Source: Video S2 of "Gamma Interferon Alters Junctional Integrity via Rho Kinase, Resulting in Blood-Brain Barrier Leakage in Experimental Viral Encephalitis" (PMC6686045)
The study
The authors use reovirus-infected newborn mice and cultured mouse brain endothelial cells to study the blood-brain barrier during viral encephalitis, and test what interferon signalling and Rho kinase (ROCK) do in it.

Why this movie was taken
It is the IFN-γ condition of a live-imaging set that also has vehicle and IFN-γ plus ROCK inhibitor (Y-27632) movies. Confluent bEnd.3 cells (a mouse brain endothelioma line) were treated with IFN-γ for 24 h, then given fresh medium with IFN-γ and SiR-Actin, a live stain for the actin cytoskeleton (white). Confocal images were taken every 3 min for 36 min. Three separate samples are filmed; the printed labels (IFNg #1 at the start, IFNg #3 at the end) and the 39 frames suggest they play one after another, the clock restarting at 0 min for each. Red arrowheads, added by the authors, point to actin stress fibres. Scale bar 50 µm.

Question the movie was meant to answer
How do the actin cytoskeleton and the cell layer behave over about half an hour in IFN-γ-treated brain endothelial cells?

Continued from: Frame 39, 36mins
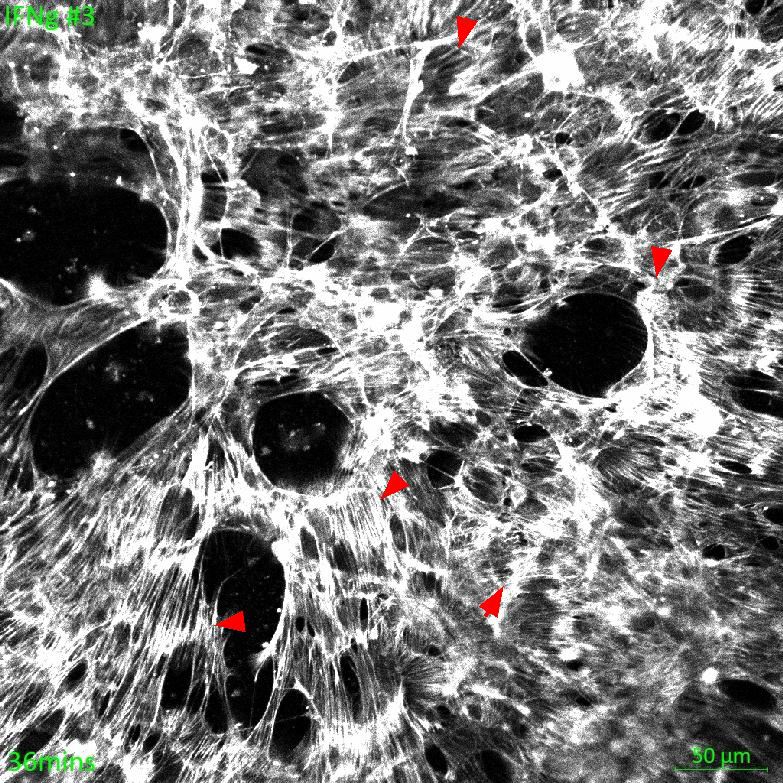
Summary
Brain endothelial cells form a barrier while their junctions and substrate attachments withstand the pull of actomyosin. After 24 h of IFN-γ, all three samples carry dense, aligned stress fibres that deform along their own axis: by 36 min about half of the tracked fibre patches are more than 5% shorter, while others are stretched. Sample 1 starts largely continuous; by 15 min actin-free openings appear and widen, often fast and then slowly, and by 36 min the oldest stop at about 50 and 65 µm. Samples 2 and 3 already have large gaps at 0 min. In sample 2, new breaks appear by 9 min, slits widen along fibres to 24 min, and another opens at 27–30 min, while the 50 µm hole closes steadily, losing about two-thirds of its area. In sample 3, bridges between openings fail in turn (18–24 min), enlarging one hole from about 42 to 66 µm before it holds steady. The likely process is local failure under tension, with recoil until an actin-rich rim carries the load. Brightness is not a measure of actin assembly: it steps down at 15 and 27 min in all three samples.

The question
Largely answered for behaviour, partly for cause. In IFN-γ-treated cells, stress fibres persist and contract locally, and the layer progressively opens while staying attached around the gaps. Sample 1 shows this best (0 versus 36 min); sample 3 shows openings merging (15–24 min), and sample 2 shows breakage alongside closure (24–36 min). The companion movies support a contractile reading. Over 36 min, tracked actin shifts by a median of about 3.5–4.2 µm with IFN-γ, 0.5–0.7 µm with vehicle and 1.0–3.0 µm with IFN-γ plus Y-27632. Fibre patches shortened by more than 5% make up 43–54%, 0–6% and 25–39%. Open area grows by about 3–5%, 0.4–2% and 0.1–1.3% of the field. The inhibited cells keep their stress fibres, so ROCK activity seems to affect pulling more than fibre presence, although some movement and gap growth remain. The vehicle layers also move locally, and they were imaged in a plane through the nuclei, so that comparison is rougher. Tension was not measured. Without junction or membrane markers, gaps between cells cannot be separated from holes through cells, nor can leakage be inferred.

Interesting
1. Sample 1 breaks open within minutes after 24 h in IFN-γ. The cytokine may leave cells pre-tensed, with the medium change, dye or light triggering failure. The companion layers, filmed with the same dye and timing, open less, so the trigger alone seems insufficient. Low to moderate confidence; film from before the medium change, varying dye and light dose.

2. Many openings are smooth ovals inside stress-fibre fields. Some may be holes through single thin cells. Known transcellular tunnels form when toxins inhibit RhoA (PMC10959525), and an encircling actomyosin cable limits their widening (PMC5490010), so finding them amid dense fibres would suggest a different route to a similar arrested rim. Low to moderate confidence; image a membrane dye with VE-cadherin or ZO-1 and reconstruct in three dimensions.

3. Openings in the same treatment end differently: bridges fail in sequence and growth then stalls at a smooth rim (sample 3, 18–36 min), whereas one 50 µm hole closes from all sides while a larger neighbour widens (sample 2, 0–36 min). Local load may decide whether a rim only holds or also draws in. The sequences are clear; the mechanics are moderately likely. Laser-cut a bridge or rim, measure recoil with and without Y-27632, and map traction forces.

